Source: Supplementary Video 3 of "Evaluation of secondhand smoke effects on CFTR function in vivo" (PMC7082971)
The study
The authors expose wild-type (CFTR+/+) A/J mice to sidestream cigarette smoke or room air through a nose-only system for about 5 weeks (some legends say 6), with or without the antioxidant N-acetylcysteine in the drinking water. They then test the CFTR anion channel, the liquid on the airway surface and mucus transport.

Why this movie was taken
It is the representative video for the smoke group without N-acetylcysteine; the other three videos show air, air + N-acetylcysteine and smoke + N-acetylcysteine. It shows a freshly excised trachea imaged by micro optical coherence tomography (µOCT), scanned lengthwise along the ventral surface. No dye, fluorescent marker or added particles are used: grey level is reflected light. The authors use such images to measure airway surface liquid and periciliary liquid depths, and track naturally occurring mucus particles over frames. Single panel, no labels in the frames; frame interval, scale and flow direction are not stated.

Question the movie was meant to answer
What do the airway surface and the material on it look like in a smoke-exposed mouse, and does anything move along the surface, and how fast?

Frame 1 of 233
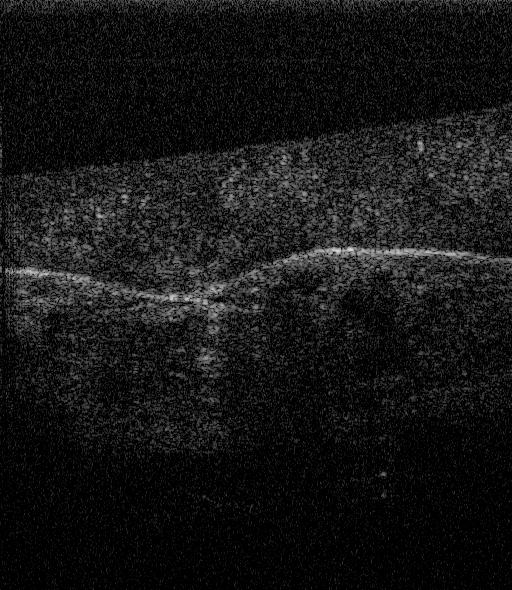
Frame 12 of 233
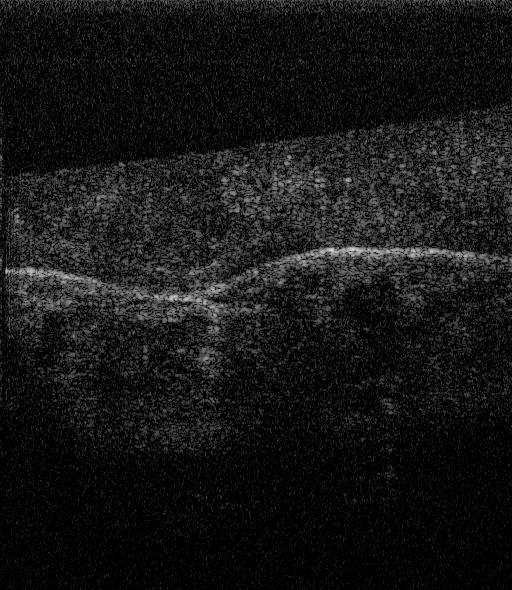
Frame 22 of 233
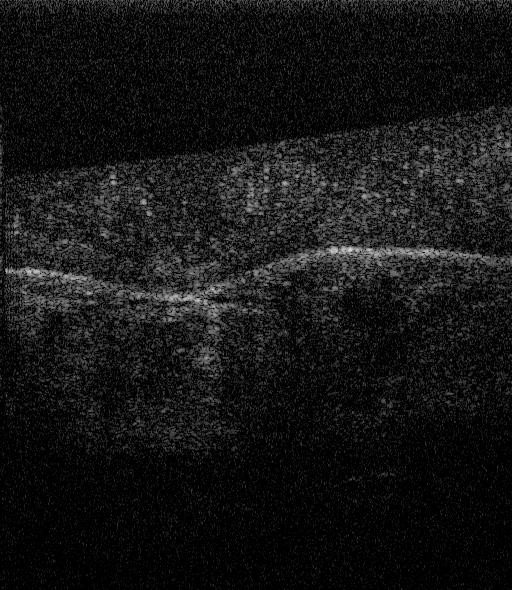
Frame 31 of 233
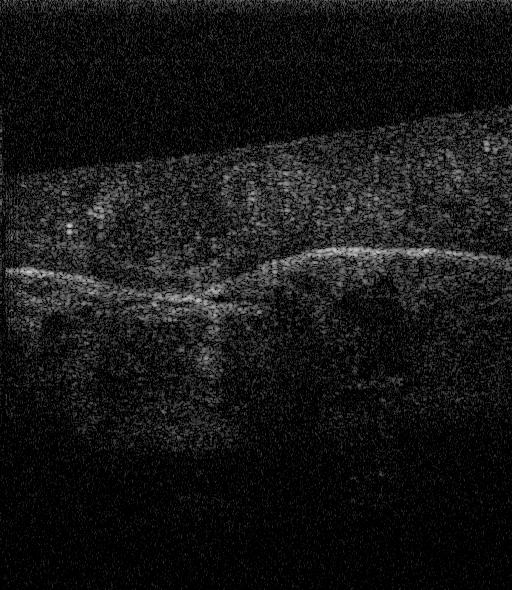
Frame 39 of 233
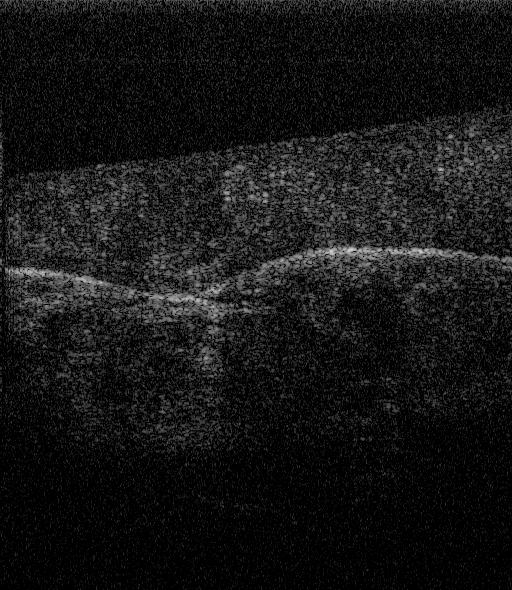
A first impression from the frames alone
A zone next to the wall without bright specks may mark the hidden epithelium and its surface layer. Seen: in the close-ups, bright specks circulate in the upper and middle liquid but almost never lie in the zone just above the line. By eye this zone is roughly a quarter to a third of the distance from the line to the free edge over the crest, and it has finer texture (for example frames 47, 113, 166, 199). Inference: if the line is subepithelial, the zone could be the epithelium plus its ciliary layer, which particles cannot enter, possibly with a mucus film. It would then give a position for the mucosal surface that a single frame does not show. Alternatives are a lubricating particle-free liquid layer or loss of contrast under the cloudy liquid.

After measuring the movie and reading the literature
Airway lining hides under cloudy moving liquid
In this one smoke-exposed mouse windpipe the cell lining is nearly as bright as the cloudy liquid on it, so single frames barely show where tissue ends, but averaging the movie shows a lining about as thick as in the air-control movie beneath slowly rotating eddies.

No histology, scale or frame rate exists for this trachea, so naming the layer rests on comparison with other movies and published anatomy. Each exposure group has one movie; blocks within it are not independent.

The observation holds. Above the bright line lies a zone with few bright specks: fewer than the liquid in 13 of 14 column blocks at 10-24 pixels and in 12 of 14 at 24-36. It is not dimming, since at equal mean brightness the liquid has roughly ten to fifty times more bright values. It is not perfectly empty: the upper third carries some bright pixels, many fixed in place, and two valley blocks break the pattern.

The interpretation holds too. Averaging removes moving speckle and uncovers a layer about 40 pixels thick in each third of the movie. Speckle memory falls to a minimum at 35-44 pixels in 12 of 14 blocks, and texture below that step persists better than in the liquid in 12 of 14. The liquid above circulates in closed eddies; its displacement vectors agree between neighbours, while those of the zone do not. One control went against this last test: in air plus N-acetylcysteine the zone did show some coherence.

In the air-control movie the same line lies under a layer whose edge is visible at 35-54 pixels, and mouse tracheal OCT measures epithelial height from bright subepithelial fibres to mucus. The zone is therefore mainly epithelium. Beating cilia at its rim are inferred, not shown; a thin mucus film is not excluded.

What is unusual is how poorly the surface shows in single frames. Across the surface, pixel discriminability is -0.27 to 0.63 here, below every air-control block (1.01-1.33). It is near zero in only 5 of 14 blocks; on the left the zone is slightly brighter than the liquid, so the surface is low-contrast rather than invisible. Smoke plus N-acetylcysteine is similar where testable. Whether smoke causes the cloudiness is untested.

The source's Fig. 8a agrees: the smoke panel has no clear surface and no depth bars. Fig. 9 plots periciliary depths at about whole micrometres, and the text I read does not discuss masking, averaging or eddies. Taking the line for the surface would overstate crest liquid depth by about 45%, but nothing shows that the authors did so.

A method warning: speckle beneath the eddies blurs even deep in tissue, so variance alone would misclassify it. Overall this is ordinary anatomy, correctly guessed, recovered by known averaging methods, with a modest measurement caution.

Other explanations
1. Particle-free lubricating liquid. For: few specks. Against: static texture in 12 of 14 blocks, no coherent displacement, tissue-like column dynamics (Spearman 0.92 with tissue, -0.33 with liquid), same-height layer in air control. About 3%.
2. Contrast loss under cloudy liquid. For: cloud overlies the zone; speckle under the eddies is blurred even in deep tissue, probably a light-path effect (inference). Against: roughly 10 to 50 times fewer bright values at equal mean brightness. Under 2% as the cause.
3. Immobile mucus or debris on a thinner epithelium. For: static mucus would look the same; smoke + NAC has a cloudy layer on its epithelium; the upper third here carries recurring bright pixels. Against: height matches air control. No available test separates a thin film from the rim. About 5% for most of the zone; a thin film is not excluded.
4. Threshold or noise. Against: three independent measures fail in mostly different, few blocks. Under 1%.

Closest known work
Nearest: PMC7093113 (opened, passages), intravital mOCT of mouse trachea. Same: epithelial height is measured from highly scattering subepithelial fibres to the start of mucus. Differs: no smoke, and no report in the passages of a surface masked by equally bright liquid. Left as new: this masked case and its recovery by averaging.
PMC3553101 (opened, passages): founding airway µOCT. Same: epithelium, lamina propria, PCL and ASL labelled, and a time-averaged (1 s) human tracheal image. Differs: no cloudy pool.
PMC12580178 (opened, passages): dynamic mOCT of human airway. Same: fluctuation separates epithelium, cilia and connective tissue; epithelium has less signal than tissue below. Differs: human, no cloudy pool.
PMC5678121 (opened, passages): OCT flow and speckle variance of ciliated tissue, including ex vivo mouse trachea. Differs: added tracer beads.
PMC9145126 (opened, passages): dynamic mOCT of cornea; method only.

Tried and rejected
Lag-1 displacement gave zero even in visible eddies: insensitive, dropped. Vector magnitude is as large in tissue as in liquid: noise, so only direction coherence was used; that control failed in air + NAC, where the zone gave 0.37, probably whole-tissue movement. The power spectrum shows no ciliary peak here. Temporal variance alone, as the reader proposed, is unsafe because columns under the eddies decorrelate through the full depth. Zone-tissue column coupling is 0.92 here and 0.79 in smoke + NAC but 0.06 and -0.20 in the air movies, so it is weak support. The >140 speck test has no positive control in air control, which has almost no such values in its zone or liquid, and it reverses in air + NAC, whose tissue is bright: fewer specks is a property of this movie, not a general mark of epithelium. Edge finding failed in the valley, the right half of smoke + NAC and 9 of 14 blocks of air + NAC (too little liquid).

